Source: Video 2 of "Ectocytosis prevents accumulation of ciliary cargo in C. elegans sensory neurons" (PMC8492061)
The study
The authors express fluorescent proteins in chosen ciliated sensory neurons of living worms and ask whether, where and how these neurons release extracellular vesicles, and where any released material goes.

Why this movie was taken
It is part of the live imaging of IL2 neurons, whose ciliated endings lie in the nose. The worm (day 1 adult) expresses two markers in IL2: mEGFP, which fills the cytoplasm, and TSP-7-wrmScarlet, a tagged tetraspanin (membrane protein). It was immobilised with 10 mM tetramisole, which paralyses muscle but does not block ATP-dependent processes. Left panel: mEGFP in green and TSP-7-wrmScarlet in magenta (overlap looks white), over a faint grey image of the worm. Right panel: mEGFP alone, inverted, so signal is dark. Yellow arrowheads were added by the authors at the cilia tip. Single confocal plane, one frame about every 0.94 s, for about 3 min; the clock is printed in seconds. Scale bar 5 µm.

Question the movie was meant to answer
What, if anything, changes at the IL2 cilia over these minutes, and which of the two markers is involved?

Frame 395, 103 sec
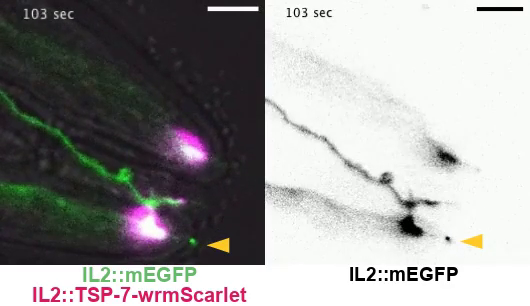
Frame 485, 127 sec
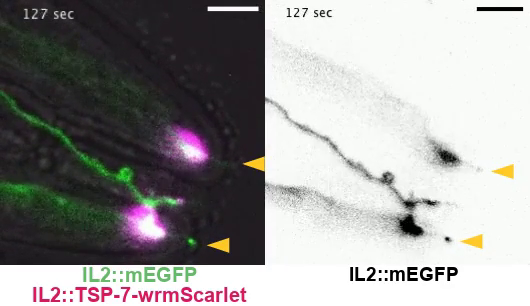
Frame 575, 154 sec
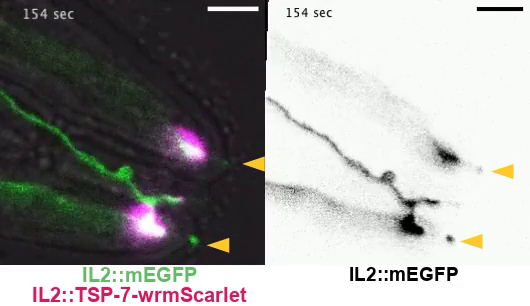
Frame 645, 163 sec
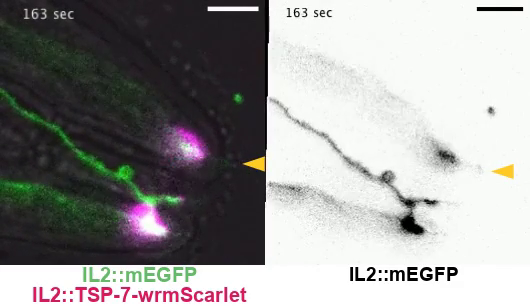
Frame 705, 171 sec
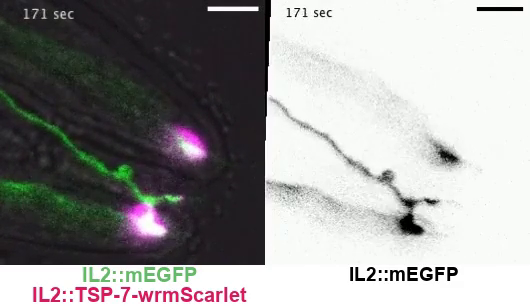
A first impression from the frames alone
Two cilia shed within about seven seconds, and the first vesicle surges as the second bud is pulled off. Seen: the first tip is loaded at 160 s, bare by 161 s, and a free mEGFP dot is beside the nose. The second tip empties at 168 s. The first vesicle, nearly still since about 163 s, starts moving in the same frame that the second bud is pulled about 0.3 µm outward, and both then travel back along the nose on similar paths. The buds were out of step in age (about 160 s against 80 s of visible filling) and size (the second holds about a quarter of the first's mEGFP), so an internal clock or size threshold shared by both cells does not easily explain the timing. Inference: external flow or shear may pull ripe buds off, so the surroundings would help decide when material leaves. Coincidence remains possible with two events.

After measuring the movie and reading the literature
Two nose cilia release vesicles close together
In one immobilised worm two sensory cilia each dropped a vesicle 15 images apart, and the second dropped just as the first, parked beside the nose, was swept away; whether moving fluid caused this is untested, and an earlier surge past the second bud did not release it.

Causation by fluid flow could not be tested: these files contain no beads, no flow pulses, and only two releases in one worm.

IL2 cilia end at the worm's nose and shed vesicles from their tips. Here two of them, well apart on the nose, each lose a bud of cytoplasmic mEGFP near the end. The first is attached at frame 623 and gone by 627; the second is attached at 679 and gone by 683. Both events and their times are in the paper's legend. The question is whether moving fluid decided when they left.

The suggestive part is real but was seen once. The first vesicle travels 8.5 and 7.5 µm in two images, then parks beside the nose. At 679 it steps 1.55 µm, then nearly 7 µm, and in that image the second bud sits about 0.25 µm farther out before vanishing. Both appear to leave on similar paths. The nose did not twitch then. Debris beside the nose shows weak, non-specific changes around both releases.

Other measurements weaken the flow reading. The parked vesicle wandered at least tenfold less than free diffusion predicts, so it was probably stuck and says little about still fluid; its departure means stronger flow or simple detachment. When it first swept past the second bud at 627-631, that bud stayed attached and moved only about 0.07 µm, against the flow. The bud thus held in one of two surges of probably similar shear. In their last attached image both buds moved mainly outward, as a stretching neck predicts, although the second shift is faint. In Video 3, the one informative comparison, a large ectosome separates and then drifts only about 1 µm in half a minute.

Timing needs care. The clock jumps four seconds at frame 575 and then runs at half its earlier rate per image, whereas Methods state 940 ms throughout. The 15-image interval is 7-8 s or about 14 s. The second bud holds about a tenth of the first's displayed signal, not a quarter.

Shear-driven release of ciliary vesicles is already known (review), and the paper calls scission here apparently random. I judge independent scission with flow as carrier most likely (about 60%) and a surge finishing the second release next (about 30%). Beads plus controlled flow pulses, scored in many worms, would decide.

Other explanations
1. Flow pulls ripe buds off (about 30%). For: onset at 679 (1 of 1 release with a tracer), common path, weak debris dips. Against: bud held in 1 of 2 surges; outward shift; Video 3 (1 of 1) separates with only slow drift afterwards.
2. Nose twitch as trigger (about 5%). Twitches at 615, 645, 691 and many earlier frames came without immediate release, and none at 623, 627, 679 or 683. At 645 the parked vesicle jumps 1.1 µm and returns and the bud dims, with no release. A delayed effect of 615, three images before release 1, is not excluded.
3. Shared internal or sensory signal to both cells (about 5%): no direct evidence, untested.
4. Editing artefact: unlikely for the events themselves (about 1%; unique images). For the quoted seven seconds about 50%.
5. Vesicle 1 came unstuck by chance at 679: included in the coincidence reading, not excluded.

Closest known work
Nearest, opened: PMC9438925 (review). It states that mechanical fluid shear appears sufficient to generate ciliary EVs in 85% of cilia (citing Mohieldin 2020). Same idea; it concerns cilia under imposed flow rather than worm nose cilia. Left as new here: only one worm in which one tip release coincides with a visible surge.
PMC8492061 (source, opened): same two scissions and times, called apparently random; no flow in the passages read.
PMC8077156 (opened, but the search terms returned only references; abstract): primary cilia release EVs under fluid-shear flow.
PMC11386954 (abstract only): mechanical force of eggs promotes exopher extrusion in worms; different vesicle and force.
PMC9829181 (opened, abstract and references only returned): worm polycystin on ciliary EVs; no flow test in what was read.

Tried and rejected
Nose twitch: whole-movie registration found twitches without release and none in the release frames. Fluorescent tracers before release 1: none found in green or magenta; the list for the third channel was cut. Grey debris as flow meter: dips at 627-631 and 683-687 are weak and not specific, and it responds mainly to twitches. Bleaching per image to settle the interval: -0.54% before and -0.40% after 575, inconclusive. Duplicate images at the events: excluded. Automatic outlier test for the second bud: unusable (robust sd 0 because of gaps); a check positions used. The first report's 'did not shift' for the second bud at 627-631 was too strong (0.07 µm in y), and its 'eleven sigma' for the first bud is dropped because twitches make the tails heavy.

